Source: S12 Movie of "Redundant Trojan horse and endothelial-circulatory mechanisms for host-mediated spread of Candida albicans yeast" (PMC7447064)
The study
The authors inject fluorescent C. albicans into the yolk sac of transparent zebrafish larvae about 32 hours after fertilization, image the fungus and host cells in the living, anaesthetised fish, and test what phagocytes and blood flow each do in the spread of yeast.

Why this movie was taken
It belongs to the experiments in which blood flow is blocked with a drug. The larva, Tg(mpeg:GAL4/UAS:nfsb-mCherry)/Tg(mpx:EGFP), was infected with a yeast-locked strain (NRG1OEX-iRFP), then bathed in 2 µM terfenadine, which stops the heartbeat. Macrophages are red (mCherry) and neutrophils green (EGFP); the far-red yeast appear to be the cyan signal, though the caption does not give the colours. Top panel: fluorescence alone; bottom panel: the same view over the transmitted-light image. Confocal time-lapse starting about 32 hours after infection; the printed clock runs from about 1 min to 7 h 45 min, about 2.3 min per frame. Scale bar length not stated.

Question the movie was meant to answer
How do macrophages and neutrophils behave around the yeast in the yolk when blood flow is blocked?

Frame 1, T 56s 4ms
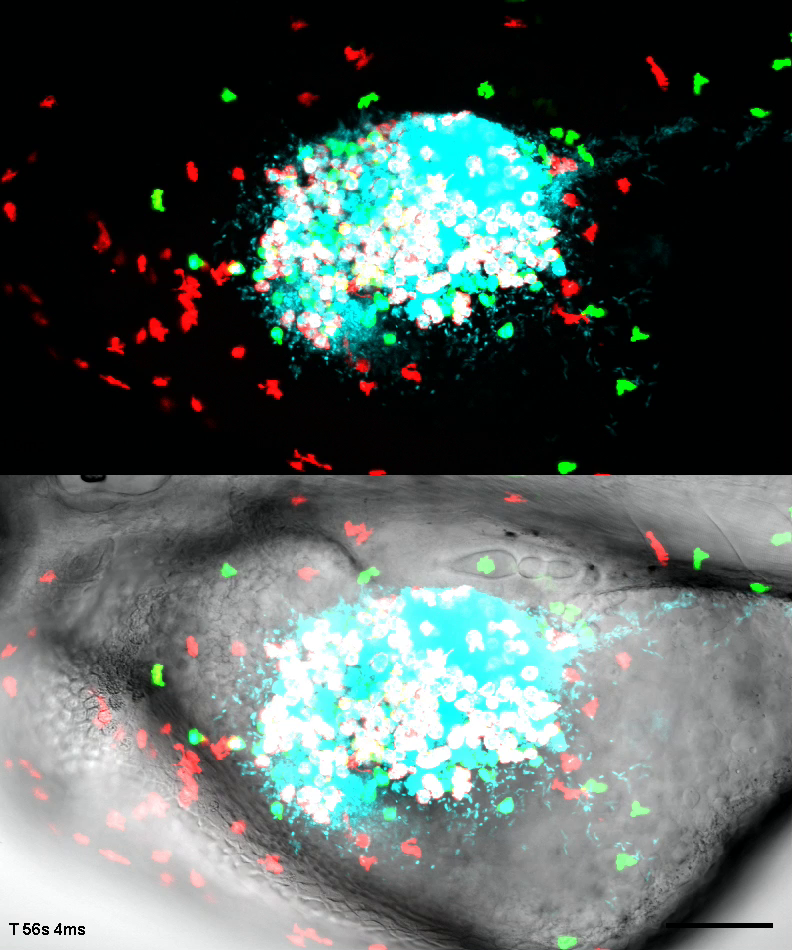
The yolk sac of a zebrafish larva, nearly three days old, holds a localized *Candida* infection. The yolk is a nutrient store wrapped in a thin syncytial layer, with blood normally crossing its surface on the way back to the heart. Macrophages and neutrophils crawl through tissue toward microbes and engulf them. Because forced NRG1 expression keeps this fungus as yeast, it should not escape by invading as hyphae. Yeast could instead be carried off inside phagocytes or travel free in the blood. Terfenadine stops the heartbeat, testing what phagocytes do when circulation can neither deliver cells nor carry yeast away, although one frame cannot confirm that flow has ceased.

The infection is already established and recruitment is advanced. Yeast form a dense mass in the yolk, with small labelled particles, probably single yeast or short chains, around its edge and along the dorsal yolk toward the tail. Many rounded macrophages crowd the mass, their mCherry coinciding with yeast signal. Some have probably engulfed yeast, but overlap in this view could also mean they lie above or below it. Neutrophils are mixed in and gathered at the margin. About five of these, standing clear of the mass, are filled with compact yeast signal, so neutrophils as well as macrophages are already loaded. Irregular or elongated macrophages and other scattered neutrophils lie farther away, shapes consistent with crawling, and most carry no obvious yeast signal.

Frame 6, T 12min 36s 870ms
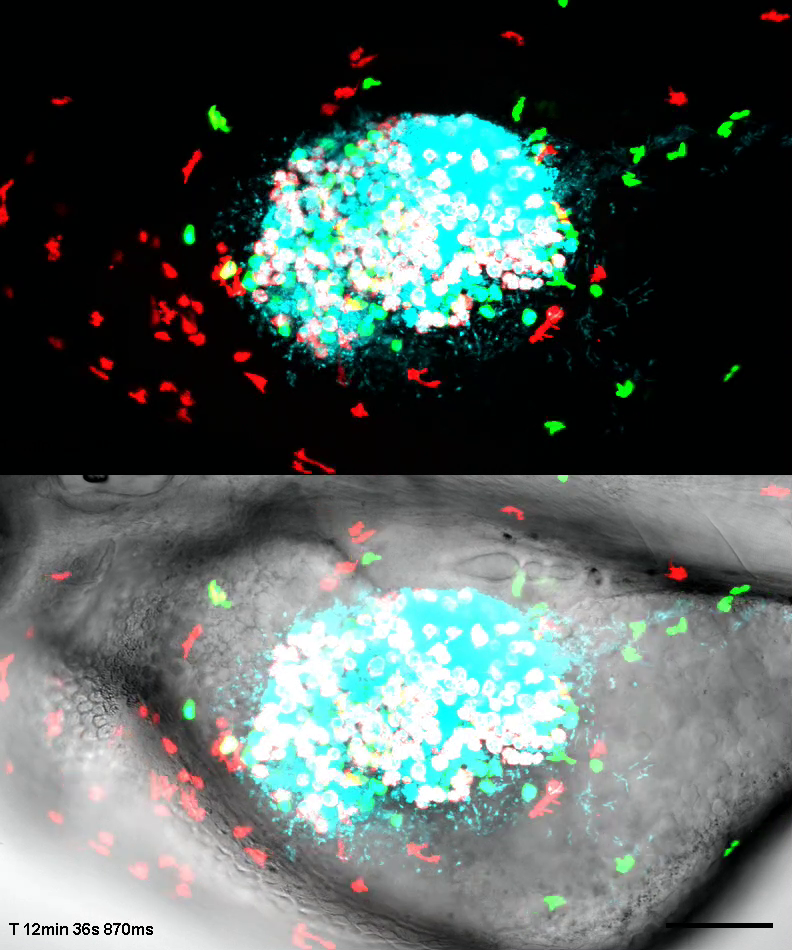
Phagocytes are patrolling by crawling, while the infected core stays put. Over about 12 minutes the neutrophils repeatedly change shape and position: a cluster at the mass's dorsal, tail-side edge breaks up, others move in from the surrounding yolk to contact the tail-side margin, and several gather along the yeast trail on the dorsal yolk. These stepwise paths fit actin-driven migration, probably guided by fungal or host chemoattractants, and show that local movement does not need a heartbeat.

Macrophages outside the mass mostly move less, extending and retracting protrusions. Beside its ventral, tail-side margin, a rounded macrophage holding a few yeast specks touches an elongated one without obvious yeast; next to them a rounded neutrophil filled with yeast barely moves. Most rounded macrophages in the mass keep their places, as expected of cells loaded with yeast or tightly packed. Toward the head, a neutrophil carrying yeast signal crawls about two cell widths dorsally, beyond the border, so yeast is being carried, though not yet far. The mass's outline barely changes, giving no sign of bulk spread or clearance yet.

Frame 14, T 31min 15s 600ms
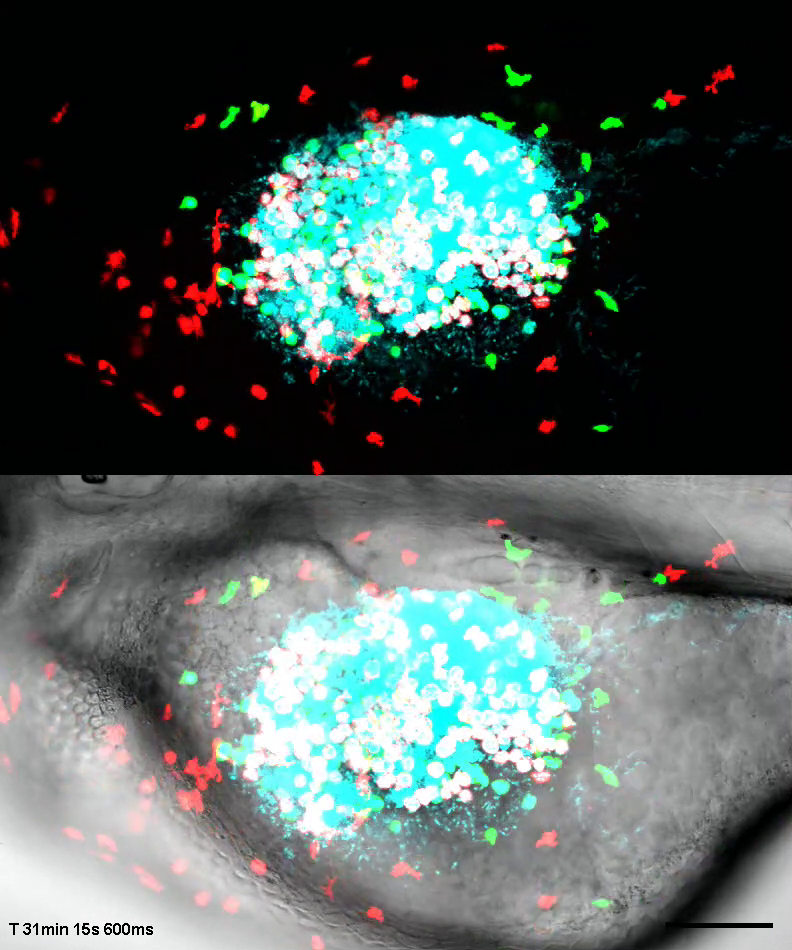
Neutrophils are now converging on the infection by crawling, which strengthens the case for guidance by local attractants. Three that started in the ventral and tail-side yolk each end closer to the mass: one reaches the yeast scattered along its ventral edge, while the others approach its tail-side flank. The group on the dorsal yeast trail has dispersed, and more neutrophils now line the dorsal, tail-side margin.

Macrophages behave more slowly. On the head side, several stretch along the mass's border or cluster just outside it beside neutrophils, perhaps held by the same cues or by contact with packed cells. At the ventral, tail-side margin, the rounded macrophage with yeast specks stays while its elongated neighbour, without obvious yeast, crawls away ventrally.

The stationary yeast-filled neutrophil beside them begins to lose its EGFP in the last five minutes, although its yeast stay bright and clumped. That could be the start of cell death or membrane leakage, since a whole cell's dye rarely vanishes so fast otherwise.

The head-side neutrophil keeps its yeast signal as it shifts dorsally, so carriage is real but short. The core remains in place, with only local reshuffling of its phagocytes.

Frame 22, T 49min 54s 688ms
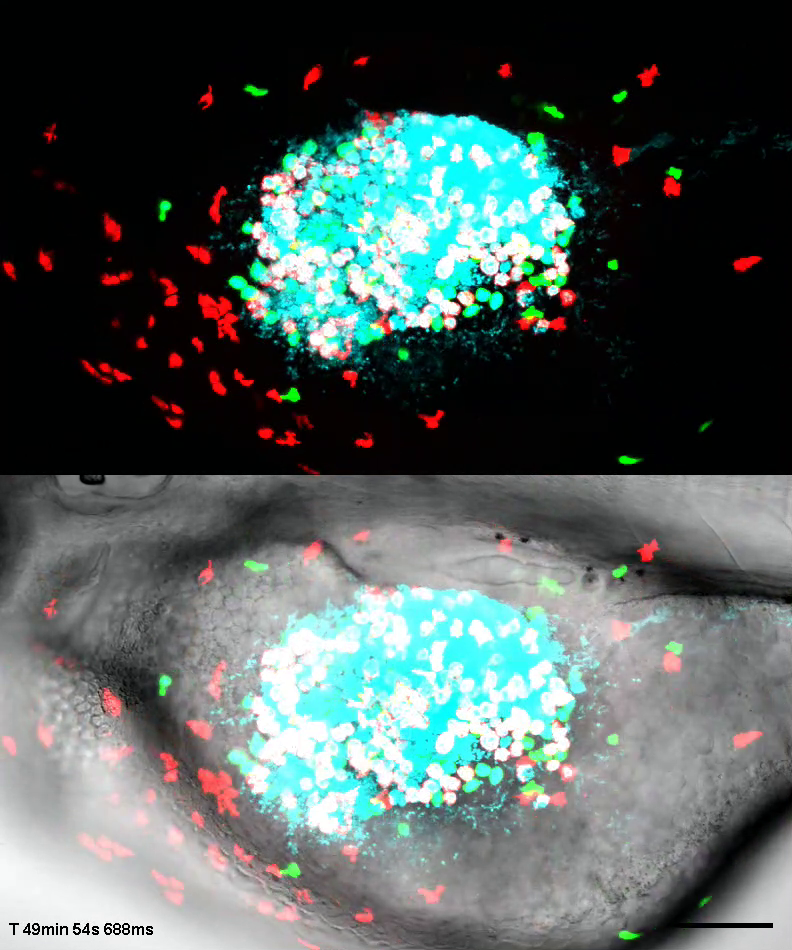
Two yeast-loaded phagocytes at the ventral, tail-side corner lose their labels, and other phagocytes crowd in on what they leave. The yeast-filled neutrophil's EGFP drops close to background by about 36 minutes, and a loaded macrophage beside it loses its mCherry within about five minutes; both leave rounded clumps of yeast in place. Loss of a whole cell's reporter points to death with leakage rather than expulsion, which in culture leaves the macrophage intact (PMC3430864), but no death marker confirms it.

Neutrophils pile onto the macrophage's remains within minutes, as in swarming toward dying cells. Macrophages follow: one from the ventral, tail-side yolk stretches, then pulls up against the yeast clump left by the neutrophil, so some macrophages crawl in while others hold the border. Another moves ventrally from the trunk onto the dorsal yeast trail, where uptake is not evident. On the head side, macrophages bunch up, and many elongated ones lie along the ventral yolk without obvious yeast.

The head-side neutrophil crawls about two cell widths farther from the mass while its yeast signal falls by roughly 40%. Its EGFP stays bright, so digestion, release or a change of depth could explain the fall. The core keeps its outline.

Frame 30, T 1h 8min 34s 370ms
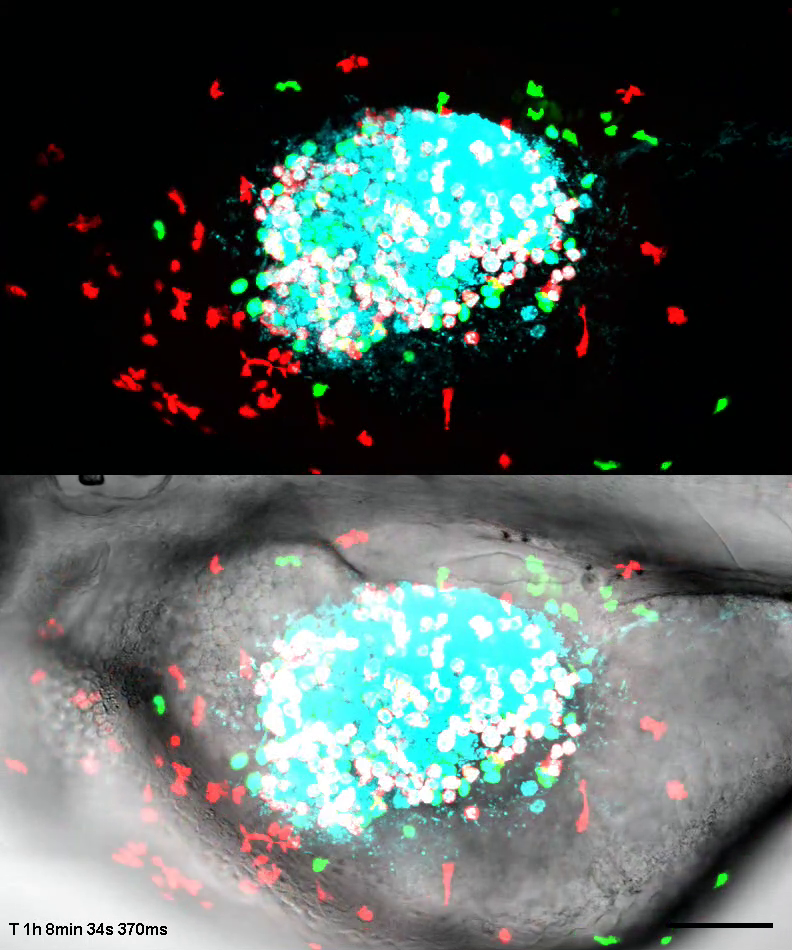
Recruitment is proving reversible: phagocytes reach the yeast, then many rearrange or leave rather than staying locked to the margin. At the tail-side corner, the knot of macrophages and neutrophils around the two unlabelled yeast clumps loosens, and an elongated macrophage without obvious yeast now lies just beyond it. The clumps stay rounded and bright, so the visitors neither swallow nor scatter them in this time.

On the head side, the bunched macrophages stretch into long, branched shapes and shift ventrally, regrouping beside the mass's lower corner. Such reshaping fits crawling along the yolk surface and probing of neighbours. One macrophage from the tail-side yolk crawls toward the mass, then slows short of it. Neutrophils accumulate again at the dorsal, tail-side edge and near the yeast trail, perhaps following a shifting local attractant.

The head-side neutrophil settles about seven cell widths from the mass. Its yeast signal is now well under half its starting level, but still above that of neutrophils without yeast, so it carried yeast away from the border and may be destroying or shedding them there. The core persists. Scattered yeast in the lower tail-side yolk have nearly gone, perhaps cleared by the phagocytes that crossed it.

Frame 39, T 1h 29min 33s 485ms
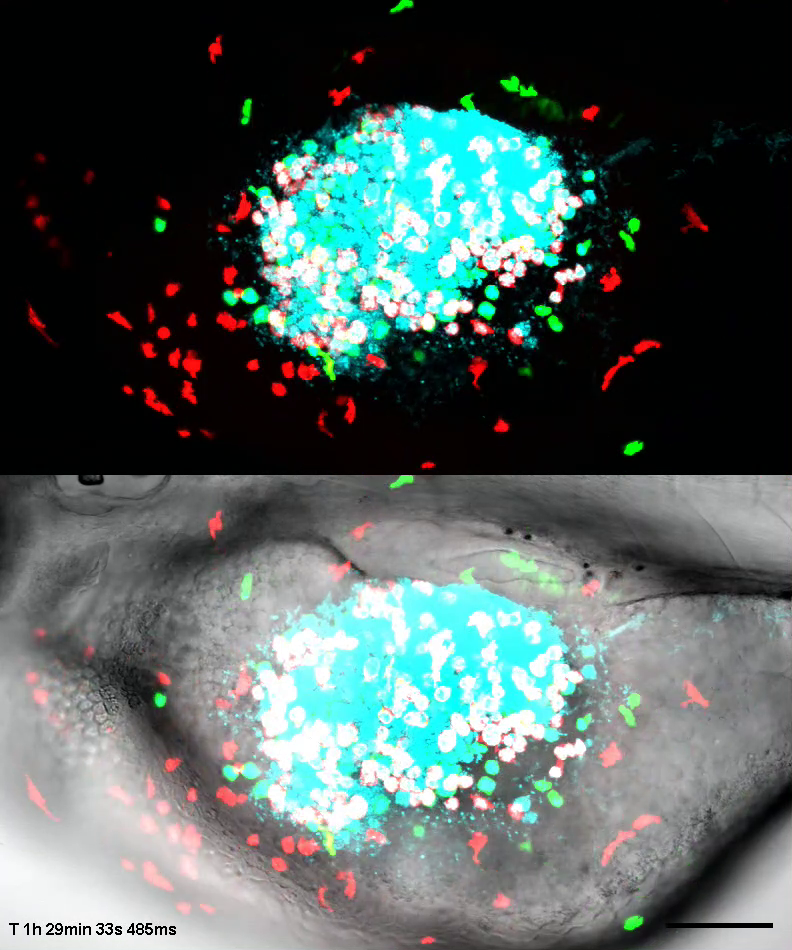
The free macrophages keep cycling between a stretched, migratory form and a rounded one, which suggests they search the border rather than travel steadily. The branched group at the head-side ventral corner stretches into long shapes that slide along the underside of the mass, then shortens into a row of compact cells. One overlaps peripheral yeast, although uptake is unproven. The ventral macrophage that had stalled short of the mass branches, elongates and ends somewhat closer.

Neutrophils shift sooner: the dorsal, tail-side group thins within about 12 minutes, while others crawl through the tail-side yolk and one reaches the ventral edge. Such turnover fits attractant signals that vary locally.

At the tail-side ventral corner, a yeast-bearing macrophage moves against the two unlabelled yeast clumps, possibly to engulf them, but contact is all that shows. Against the head-side border, two yeast-marked neutrophils sit side by side; the one that left earlier stays well out in the yolk with a faint yeast signal. The core's outline holds, so crawling phagocytes produce no clear long-range dispersal.

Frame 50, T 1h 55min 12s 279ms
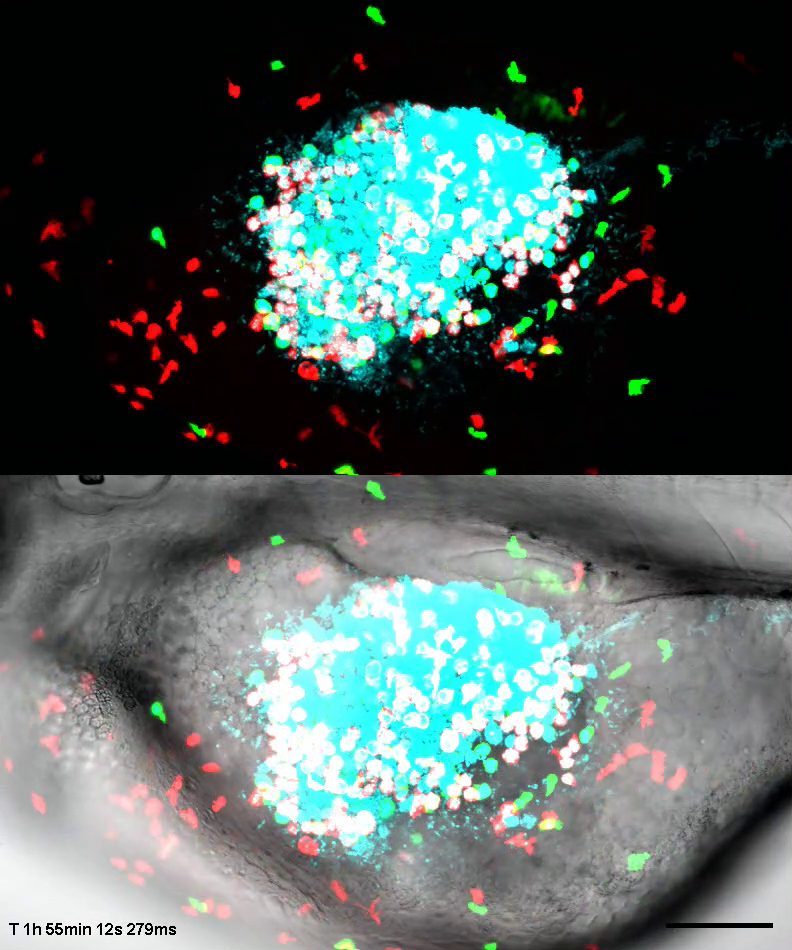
The yeast clumps at the tail-side ventral corner are drawing a mixed group of phagocytes. The ventral macrophage that had kept stalling finally stretches out and reaches them, joining other macrophages, and neutrophils crawl down from the nearby margin to press against the same cluster. Such a gathering fits attractants from exposed yeast or the remains of dead host cells. One neutrophil overlaps mCherry, which could be uptake of macrophage debris or simply one cell above another. Both clumps persist, so clearance is not shown.

Traffic also runs outward. A neutrophil that was against the ventral margin, also overlapping mCherry, crawls steadily away across the ventral yolk without obvious yeast, and the macrophage row at the head-side ventral corner thins. In the tail-side yolk, macrophages align in a loose chain without yeast signal. The pair of yeast-marked neutrophils on the head side now lies against the margin, so those two return rather than carry yeast outward; the earlier leaver stays out, still faintly marked. The mass has begun to extend ventrally, by about one cell width, with its centre in place.

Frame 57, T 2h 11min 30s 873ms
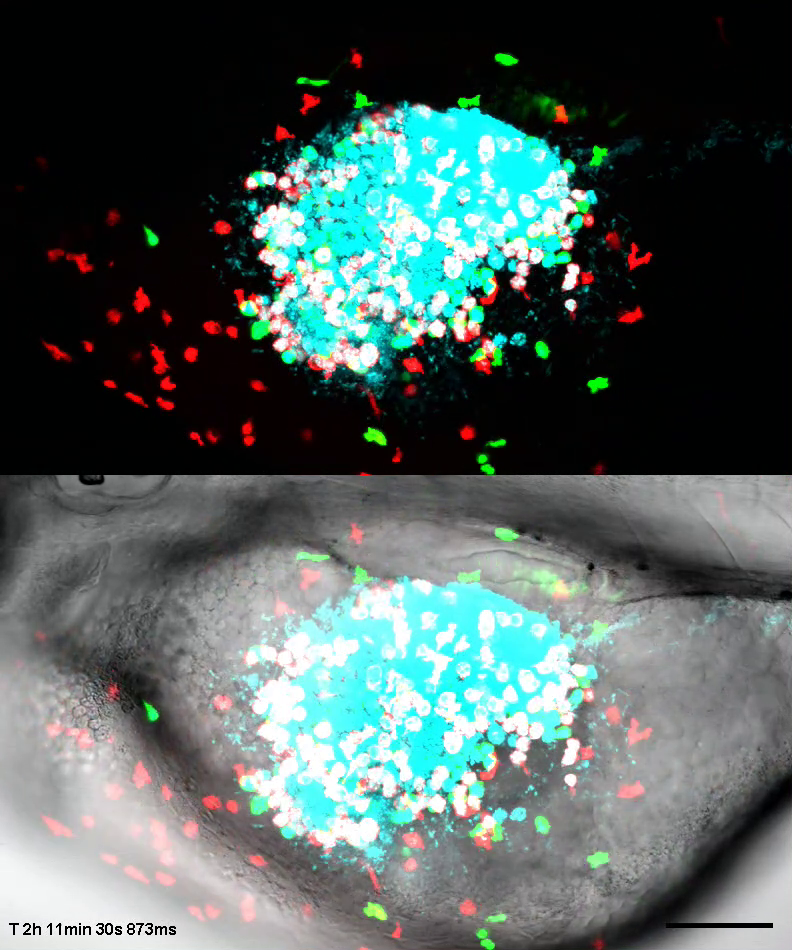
The gathering at the tail-side ventral yeast bodies breaks up, suggesting phagocytes sample this yeast and move on rather than clearing it. Macrophages first bunch and stretch there; one then appears to crawl dorsally into the notch in the mass's tail-side margin, ending curved around a yeast-bearing cell. That posture could be attempted engulfment or simple contact. A few macrophages and neutrophils stay beside the yeast bodies, which persist.

The loose macrophage chain in the tail-side yolk also disperses, its cells rounding or branching separately and some ending nearer the mass.

Neutrophils shift toward the dorsal border: several from the trunk side crawl ventrally, and two reach the mass's edge, consistent with tissue migration continuing to supply the infection. Ventrally, a neutrophil with faint mCherry overlap, possibly the one that had left, crawls back toward the mass, so departure may be temporary.

Inside the core, a branched macrophage reshapes without travelling. The yeast mass keeps its outline, with no visible export.

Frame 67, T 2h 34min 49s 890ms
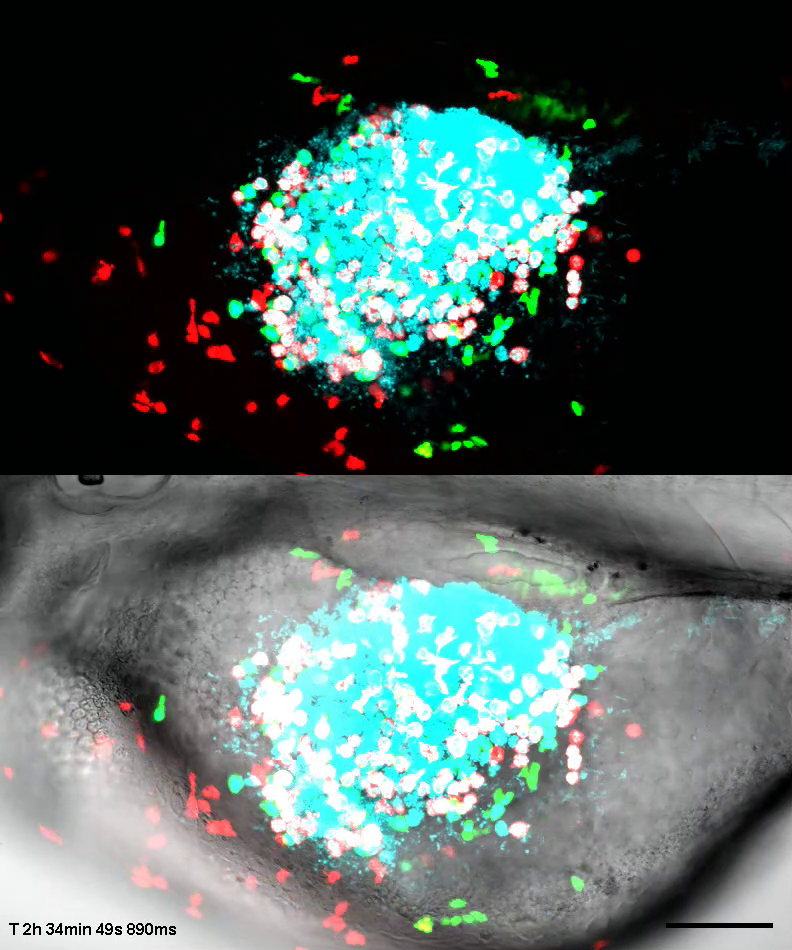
A macrophage appears to engulf one of the two unlabelled yeast clumps at the tail-side ventral corner, the clearest uptake so far. A rounded macrophage already loaded with yeast crawls onto the clumps at about 2 h 16 min; within five to seven minutes three yeast bodies have become two, and the farther one is now enclosed in its mCherry and stays so. One cell lying over the other is still possible, but the lasting overlap makes uptake more likely. The other clump remains without label.

A second wave of phagocytes, now mostly neutrophils, also gathers there: one crawls in from the tail-side yolk, and several finish stretched against or between the bodies.

Macrophages keep arriving elsewhere. On the dorsal, head-side border, one extends a long thin process toward the mass, then shortens at the margin, consistent with front-led crawling. On the ventral, head-side flank, others branch and bunch just outside.

The mCherry-overlapping neutrophil approaches the mass, turns back, and joins neutrophils in the ventral yolk, supporting reversible recruitment. Head-side, a yeast-marked neutrophil moves just beyond the border and stays there, so short carriage is again possible. The core's outline changes little, and long-range export remains unseen.

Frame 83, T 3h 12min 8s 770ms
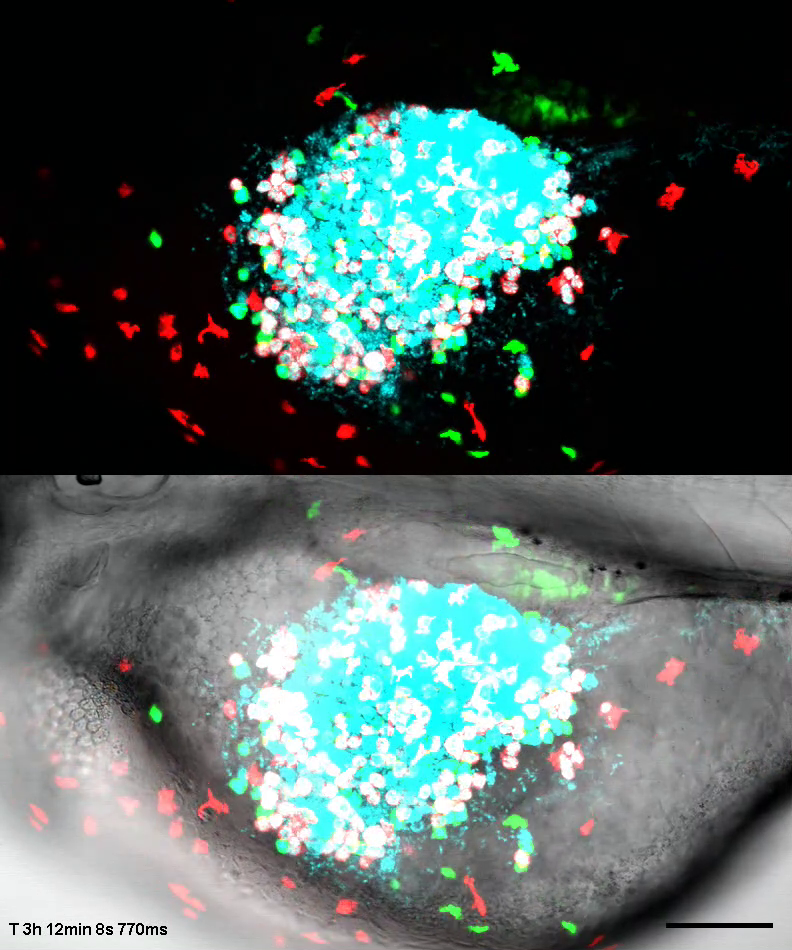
Macrophages are reaching the infection from farther tailward, the clearest directed arrivals so far, so recruitment probably draws on tissue beyond the nearby yolk. At least three appear in the tail-side yolk, without obvious yeast, and crawl headward. Two advance along the dorsal trail, while a third seems to reach the tail-side margin within about half an hour. That persistence fits a guiding attractant, and shows that stalled circulation need not prevent local resupply.

The column of yeast-bearing macrophages at that margin has compacted into a rosette, suggesting contact or adhesion. A rounded macrophage beside it shifts ventrally, so not all movement is inward.

The second neutrophil gathering at the ventral yeast bodies has thinned, with some neutrophils now against the margin. Yeast-marked cells remain there in a short chain with neutrophil and macrophage signal, making clearance unlikely. Ventrally, neutrophils cluster and separate, and a macrophage meets them, then elongates toward the mass. Head-side yeast-marked neutrophils stay by the border; long-range carriage remains unseen.

